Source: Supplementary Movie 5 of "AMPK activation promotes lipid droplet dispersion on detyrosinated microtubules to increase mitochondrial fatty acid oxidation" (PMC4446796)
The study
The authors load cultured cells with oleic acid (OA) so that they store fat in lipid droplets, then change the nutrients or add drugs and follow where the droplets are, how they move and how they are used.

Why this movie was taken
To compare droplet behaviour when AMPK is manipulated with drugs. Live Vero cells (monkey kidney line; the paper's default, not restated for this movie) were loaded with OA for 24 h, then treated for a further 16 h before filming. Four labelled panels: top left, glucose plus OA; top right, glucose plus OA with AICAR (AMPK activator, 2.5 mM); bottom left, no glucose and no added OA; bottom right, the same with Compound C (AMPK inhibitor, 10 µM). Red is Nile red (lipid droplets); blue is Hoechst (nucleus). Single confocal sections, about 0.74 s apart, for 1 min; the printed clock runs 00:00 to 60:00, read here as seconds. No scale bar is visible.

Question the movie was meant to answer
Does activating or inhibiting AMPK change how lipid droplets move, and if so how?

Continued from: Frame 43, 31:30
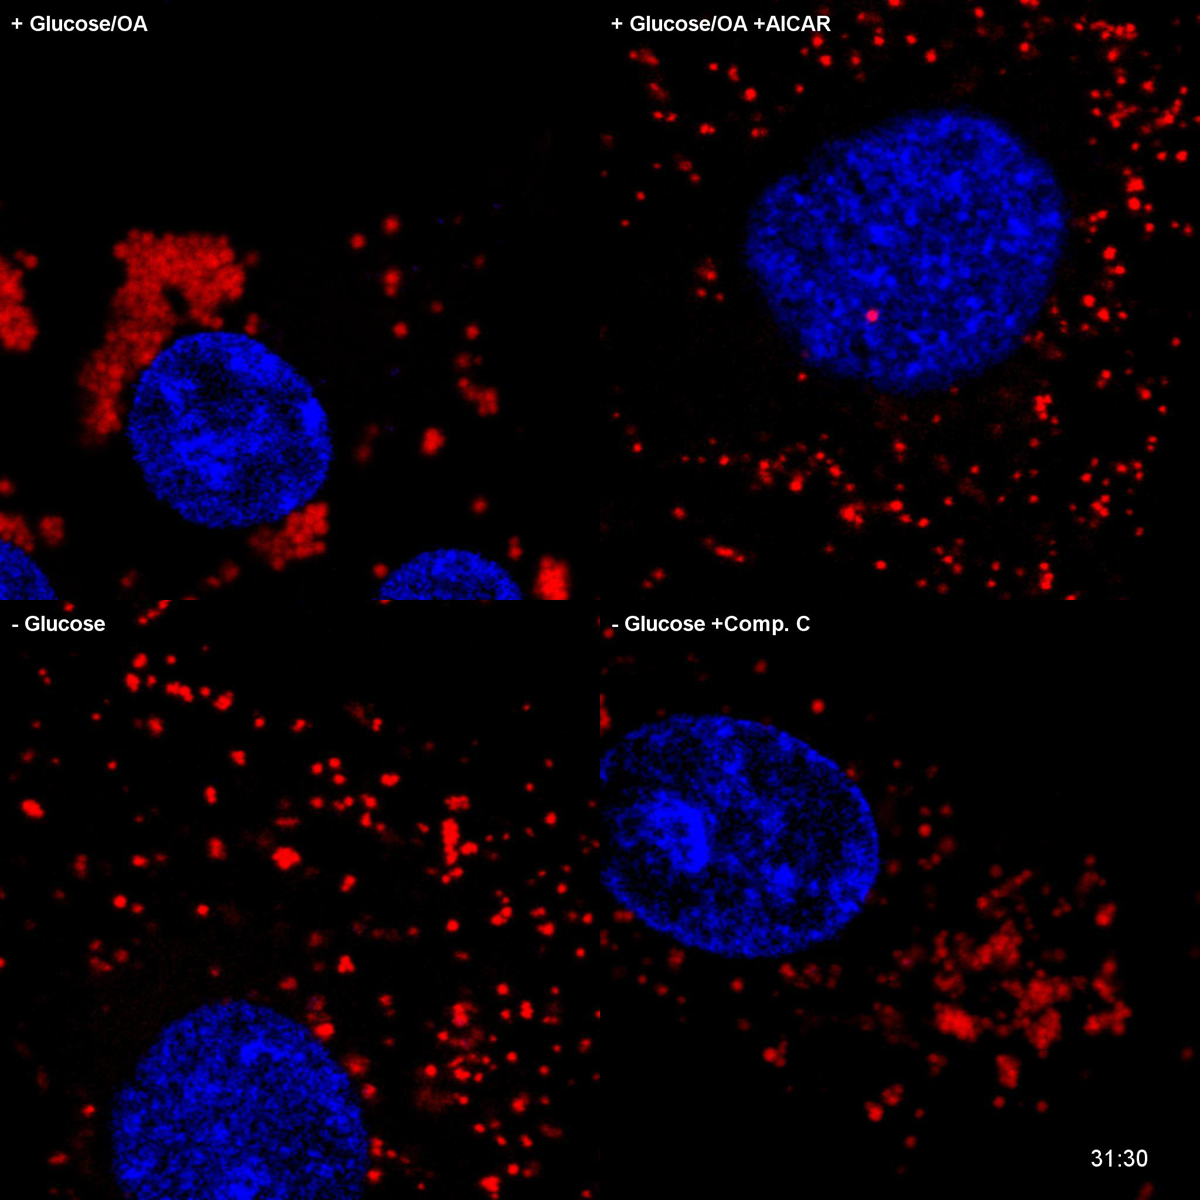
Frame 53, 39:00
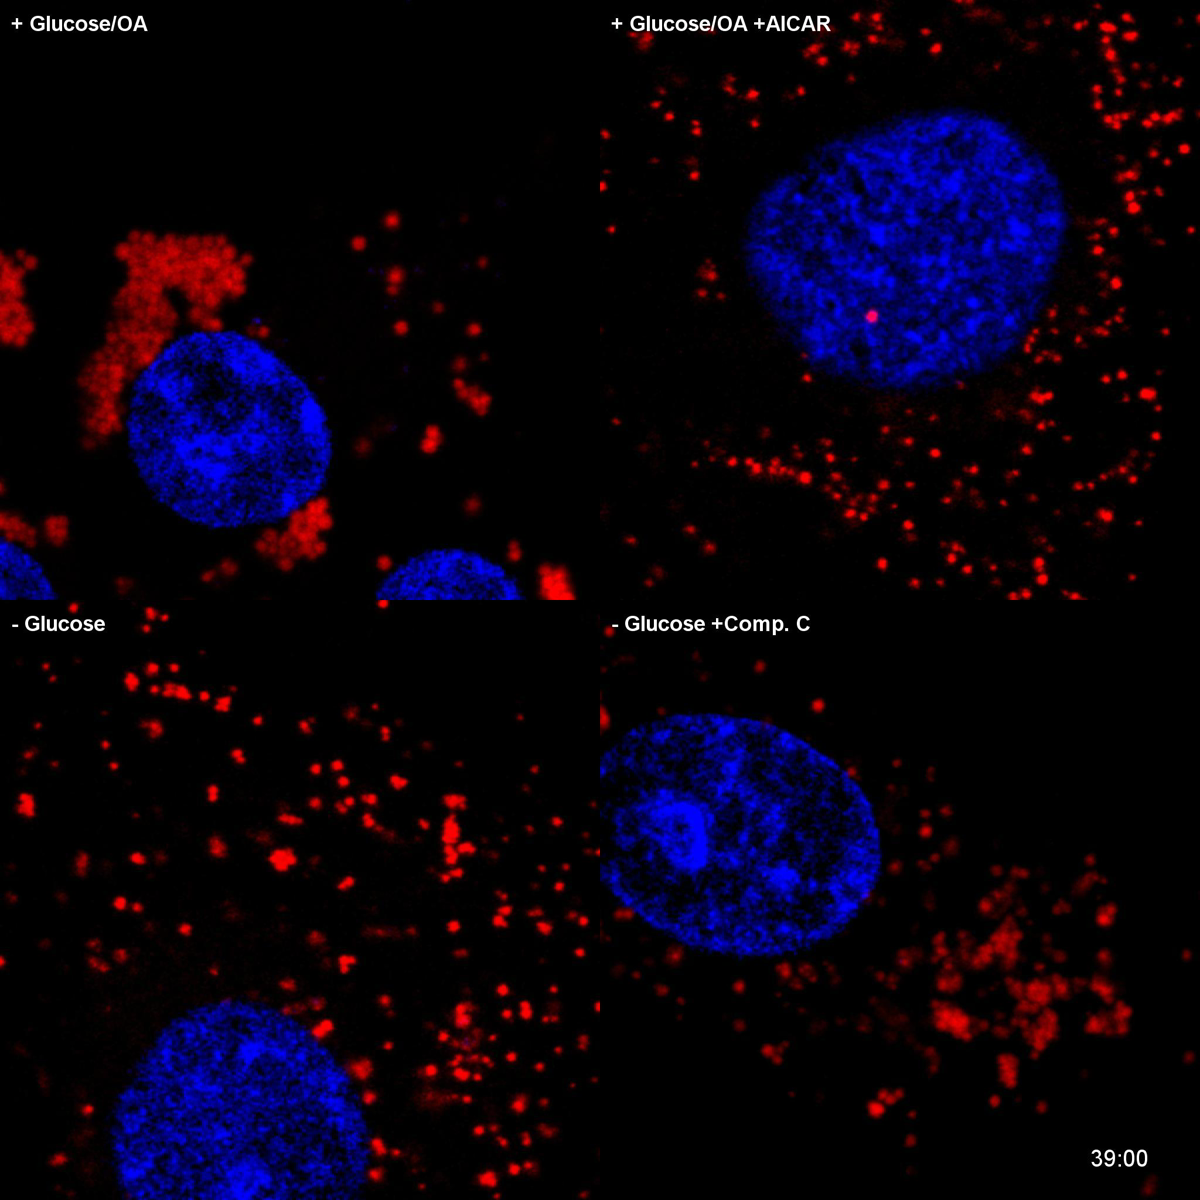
The AICAR-treated cell keeps its droplets in local turnover, yet they return to the same lines. The slanting row at the cell's side reforms almost where it stood at 24:00, and below the nucleus the loose group lines up as a slanting string over the last couple of seconds. Recurrence in the same places favours a lasting support, such as a microtubule or ER tubule, or a border of accessible cytoplasm, though crowding still makes chance alignment possible. Farther below, on the narrow line seen at 10:30, a compact row stretches out and droplets move one way along it, one by probably about four droplet widths in five seconds. Identities blur where droplets touch, but this is another candidate for transport along a track. The droplet over the nucleus remains fixed.

In the starved cell, one small droplet leaves its place and creeps more than three droplet widths toward a stationary one, so a few droplets there do travel. One group near the edge of the field changes from a sideways to an upright arrangement almost in place, which looks like pivoting or internal rearrangement. Most other droplets keep their pattern. The fed and Compound C clusters hold together, so their restraint persists.

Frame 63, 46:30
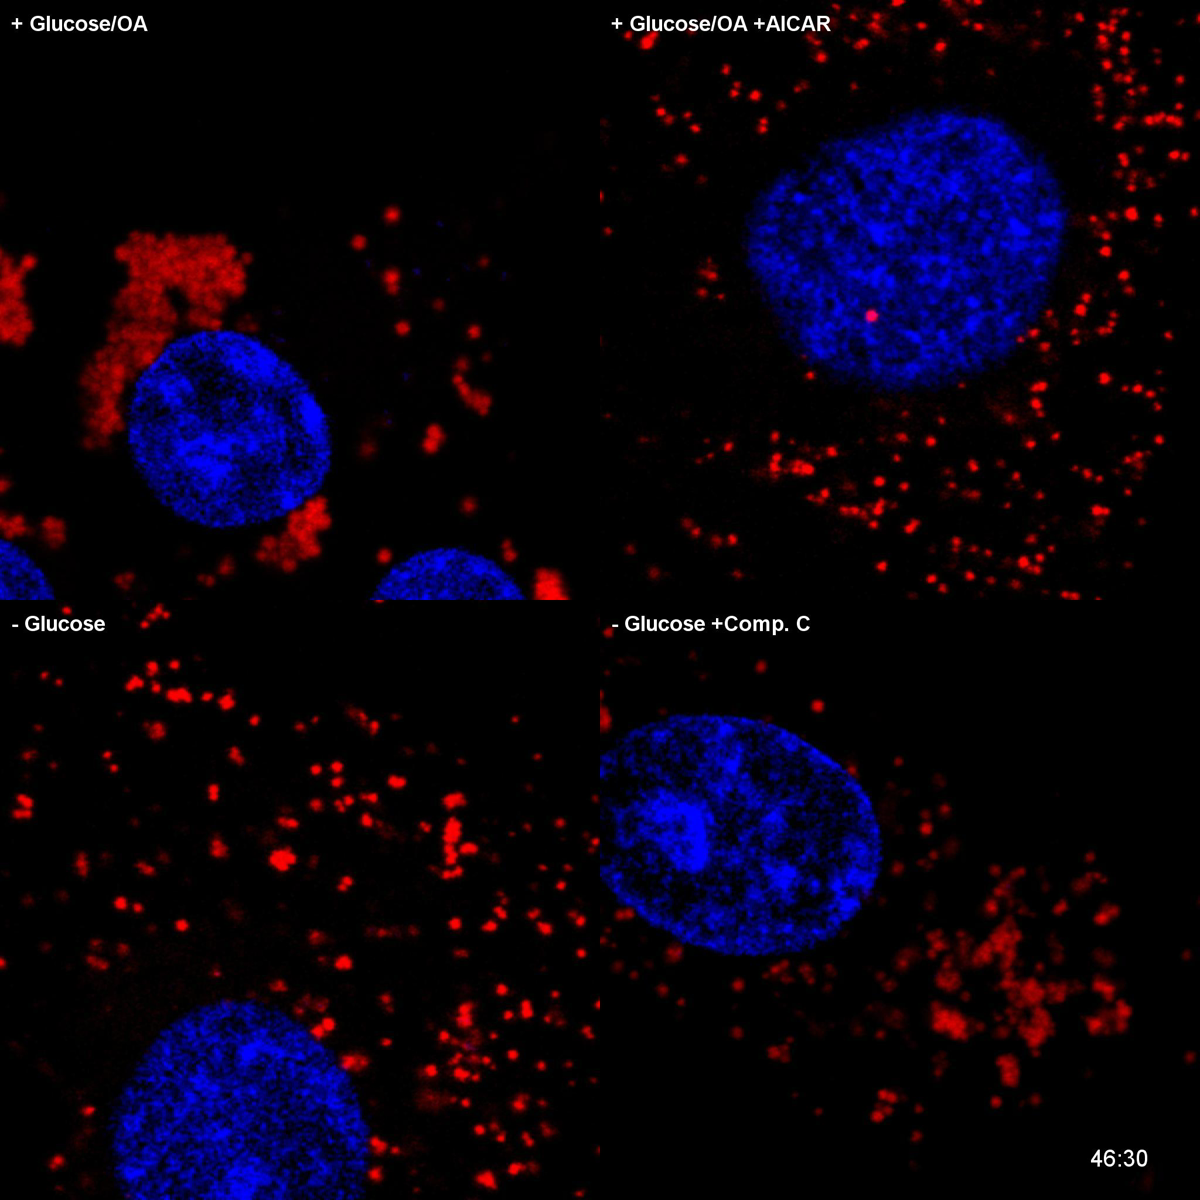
The AICAR-treated cell keeps its droplets mixing without redistributing them. The slanting string below the nucleus splits into clumps within about two seconds, partly realigns a second or two later, and ends the interval as a loose knot. Repeated bunching and realigning is what droplets stepping independently along a shared support, or jostling against a border, could produce. The droplet over the nucleus and the small group beside it stay in place and in focus, so a whole-cell focus shift is unlikely to explain the turnover, though single droplets may still cross the section.

The steady mixing suggests that dispersion was established during the 16 h treatment and is now being maintained. Probably, such mixing increases chance encounters with mitochondria, which are unlabelled here.

In the starved cell, a droplet beside the nucleus moves about four droplet widths along the nuclear rim in six seconds, passing into a fainter group. So steady a course could be motor-driven, although its identity is less sure inside that group. The droplet that was creeping toward a stationary neighbour slows as it comes close. The upright group and most others persist with only small shifts. With Compound C, a small outlying group loosens while the main cluster holds together, and the fed cell's packed masses barely change.

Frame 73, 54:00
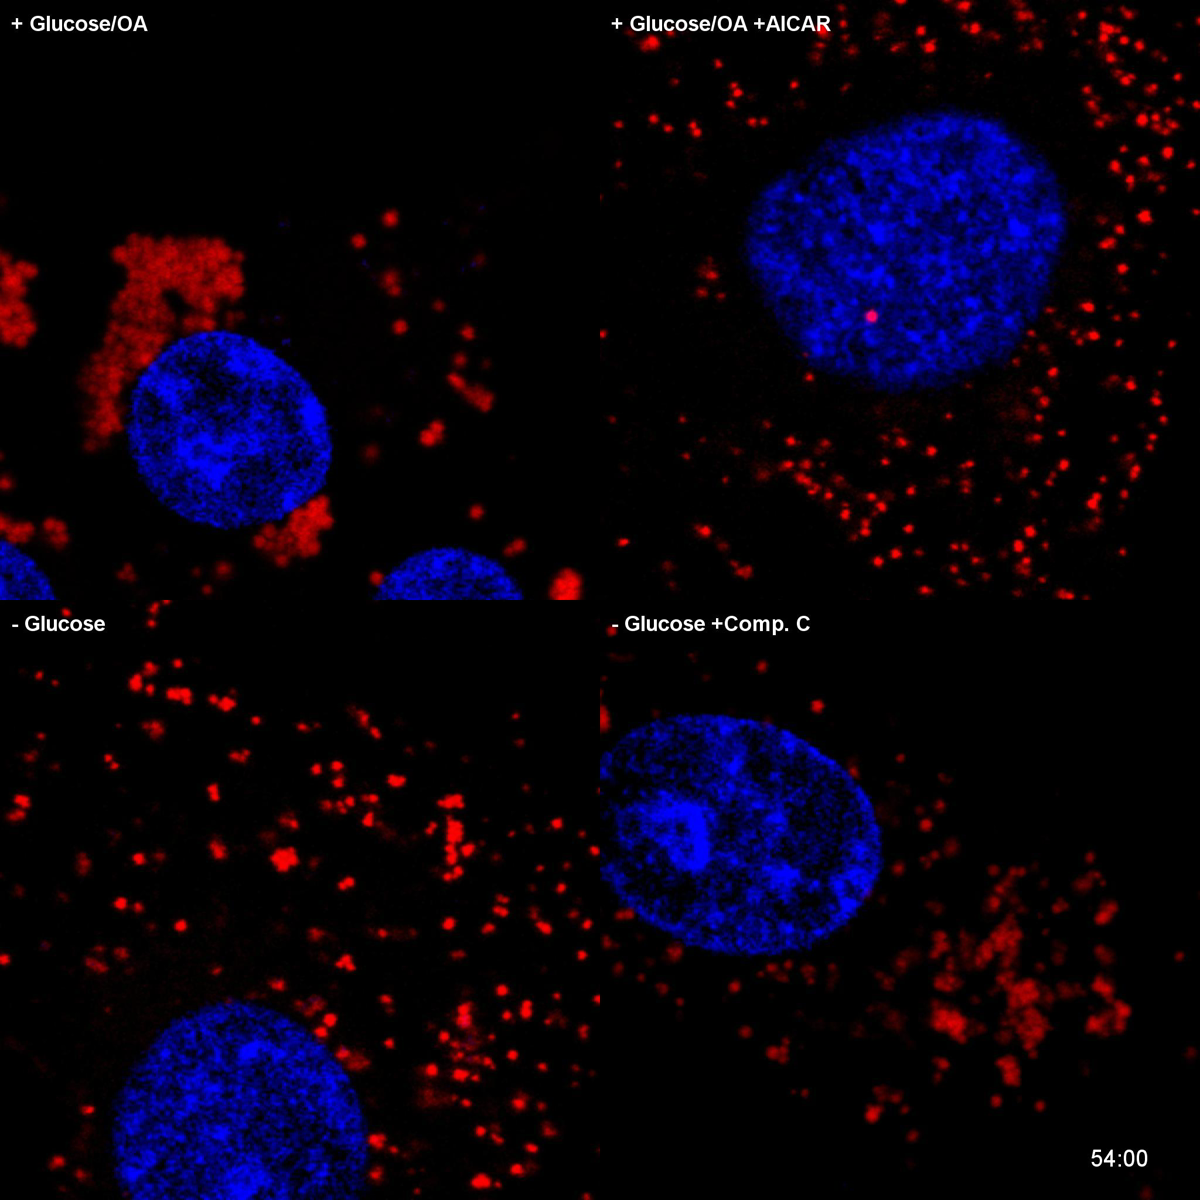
The AICAR-treated cell keeps its droplets moving locally and ends the interval more evenly spread below the nucleus. The loose knot there opens within about two seconds, and its members spread along a slanting line that keeps returning in roughly the same place while individual droplets change. Its recurrence suggests a lasting structure, perhaps a microtubule bundle, an ER sheet or simply the border of the droplet-accessible cytoplasm. None is labelled, and I cannot follow one droplet along it, so this is not proof of transport. The droplet over the nucleus stays fixed.

In the fed field, a compact group beside the neighbouring nucleus shifts sideways by part of its width while that nucleus stays still. Packed droplets can therefore be displaced together, probably because they adhere or share a tether. The large juxtanuclear masses keep their shape. In the starved cell, the droplet travelling along the nuclear rim emerges from the far side of the fainter group and stops there, as expected if runs end in capture or loss of the motor's grip. The upright group and the Compound C cluster show only small adjustments, so high mobility of most droplets remains specific to AICAR among these fields.

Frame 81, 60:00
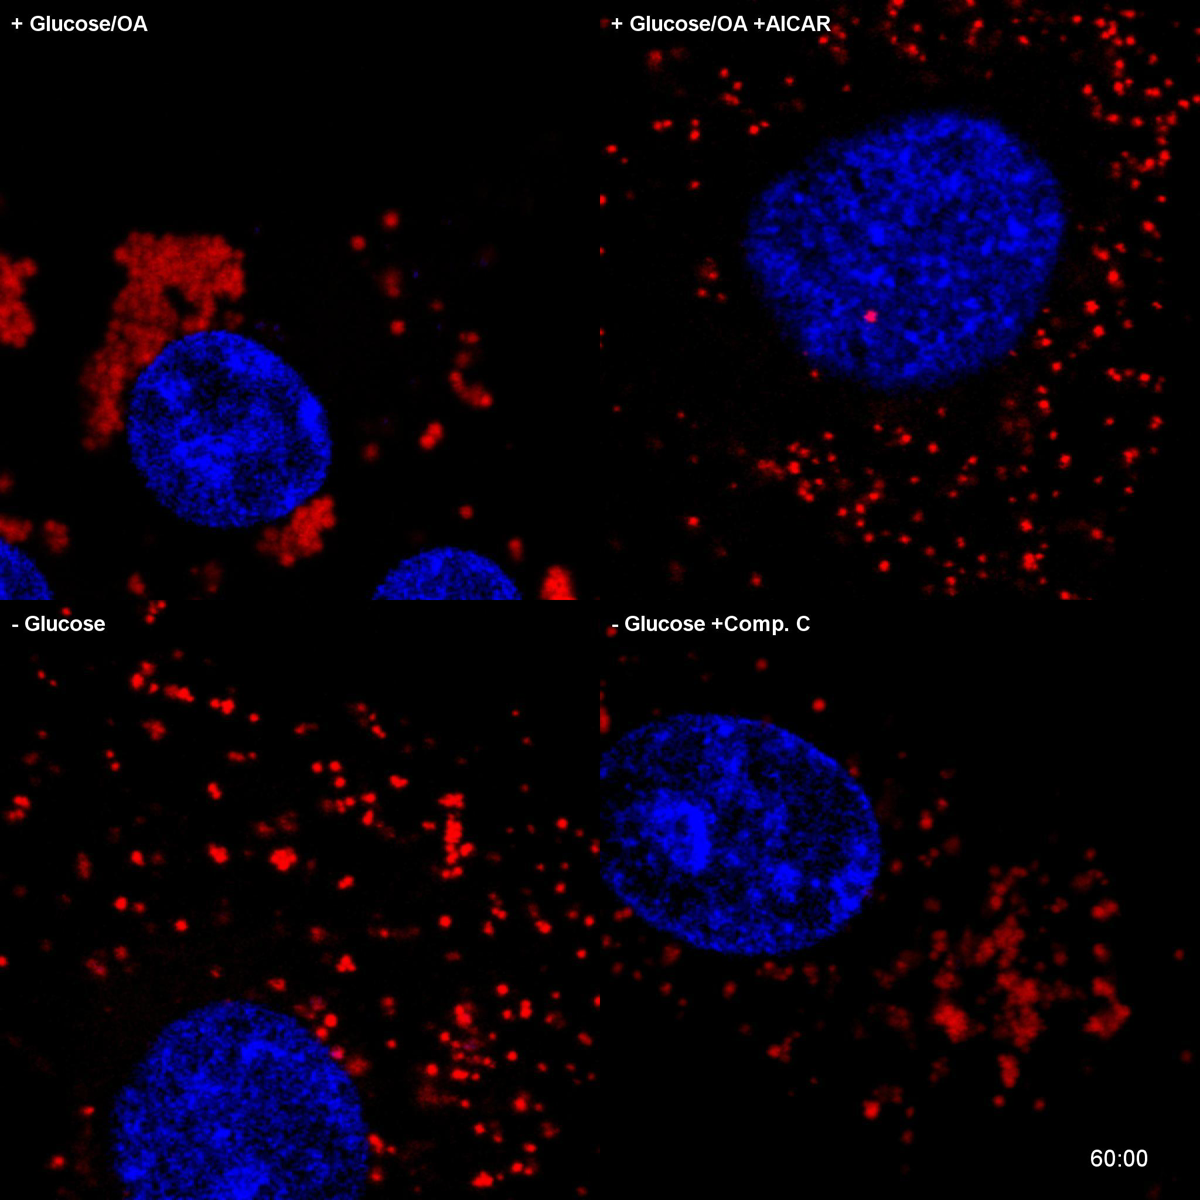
The AICAR-treated cell keeps its droplets mixing to the end, still without net movement toward or away from the nucleus, but one now makes a clear run. An isolated droplet at the cell's side travels more than five droplet widths in about five seconds with little reversal, and no neighbour is close enough to confuse it. Motor-driven transport is the likeliest cause, though its track is unlabelled. The slanting line below the nucleus lasts about four seconds as its members shift, then loosens mainly at its far end.

The fed cell's juxtanuclear masses keep their shape, a small peripheral string bends, and the compact group by the neighbouring nucleus swings back, as if tethered. The starved cell largely keeps its pattern, and the Compound C cluster only readjusts at its edges.

Over the minute, AICAR goes with dispersed, locally mobile droplets, whereas well-separated droplets move equally little in starvation with or without Compound C. This fits AMPK activation promoting mobility, mostly as back-and-forth steps with occasional runs, but dispersion and mobility can separate. Testing the mechanism needs tracking across many cells, measured AMPK activity, AMPK loss and microtubule disruption.

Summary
Cells store oleic acid as triglyceride in lipid droplets. In many cells, droplet position depends on microtubule motors and on attachments to ER, mitochondria and other droplets. The arrangements were already set by 16 h of treatment at 00:00: juxtanuclear masses in the fed cell, dispersed droplets with AICAR or without glucose, and a loose one-sided cluster with Compound C.

Over the minute, the AICAR-treated cell kept exchanging droplets locally, without net movement toward or away from the nucleus. Groups below its nucleus gathered by 16:30, opened by 24:00 and repeatedly re-formed slanting strings in the same places (39:00–60:00). A few droplets travelled one way: along a narrow line (10:30, probably 39:00) and at the cell's side (54:00–60:00). Most starved-cell droplets held their places, but one crept toward a stationary neighbour (33:00–46:30) and another moved along the nuclear rim (40:30–49:30). The fed masses kept their outlines, and the Compound C cluster reshaped without dispersing.

Most AICAR steps reversed rather than continued, so runs were exceptions. Arrangement and mobility appear partly separable. In other starved cells, droplets likewise alternate between confinement and faster movement along straight microtubules (PMC10582609).

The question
The movie answers partly. With AICAR, well-separated droplets moved about half a droplet width per frame, against roughly one-sixth or less in the other three cells, and changed neighbours within seconds (00:00, 10:30, 31:30, 46:30 and 60:00). This supports AMPK activation increasing mobility, mostly local.

For Compound C, the proper comparison is the starved cell. Clustering is clearly greater with the drug, but well-separated droplets took equally small steps in both, so no inhibition of motion is visible here. Other work links AMPK phosphorylation of the droplet protein PLIN3 to dispersion in starvation (PMC6468040).

The fed and starved recordings also appear in the paper's Supplementary Movie 1, so they are not additional cells. There, a cell given glucose but no further OA also has dispersed droplets, and they lose their pattern faster than the starved cell's; OA withdrawal, not only glucose lack, may matter. A nocodazole-treated starved cell in that movie keeps nearly motionless masses, as expected if dispersion and motion need microtubules. One field per condition, single sections, drugs with AMPK-independent effects (PMC5085118) and unmeasured AMPK activity leave the cause open. The change from clustered to dispersed happened before filming.

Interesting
1. One droplet within the AICAR-treated cell's nuclear outline stays fixed, to within about a tenth of its width, while its neighbours outside move. It may be a nuclear lipid droplet, as forms in other oleate-treated cells (PMC7266991), or one held in a nuclear fold or against the envelope. Its position is secure, its compartment uncertain. Z-stacks with lamin and ER markers, then electron microscopy, would distinguish these.

2. The starved cell keeps an upright droplet group from 00:00 to 60:00, while a small droplet elsewhere travels to a stationary neighbour and stays beside it from about 50:00. Both are clear; local tethers to ER, mitochondria or other droplets are a guess. Labelling these organelles and pulling on the groups with optical tweezers would test it.

3. Nile red fades by about a third in the packed fed mass and more in the Compound C mass, but less in loose droplets of the same cells and little in the two dispersed cells. Photobleaching is likely, since a minute is short for substantial fat use. The within-cell difference argues against imaging settings alone; loose droplets may regain dye faster, or move in and out of the section. Matched-exposure measurements, FRAP and a fluorescent fatty acid would separate these.

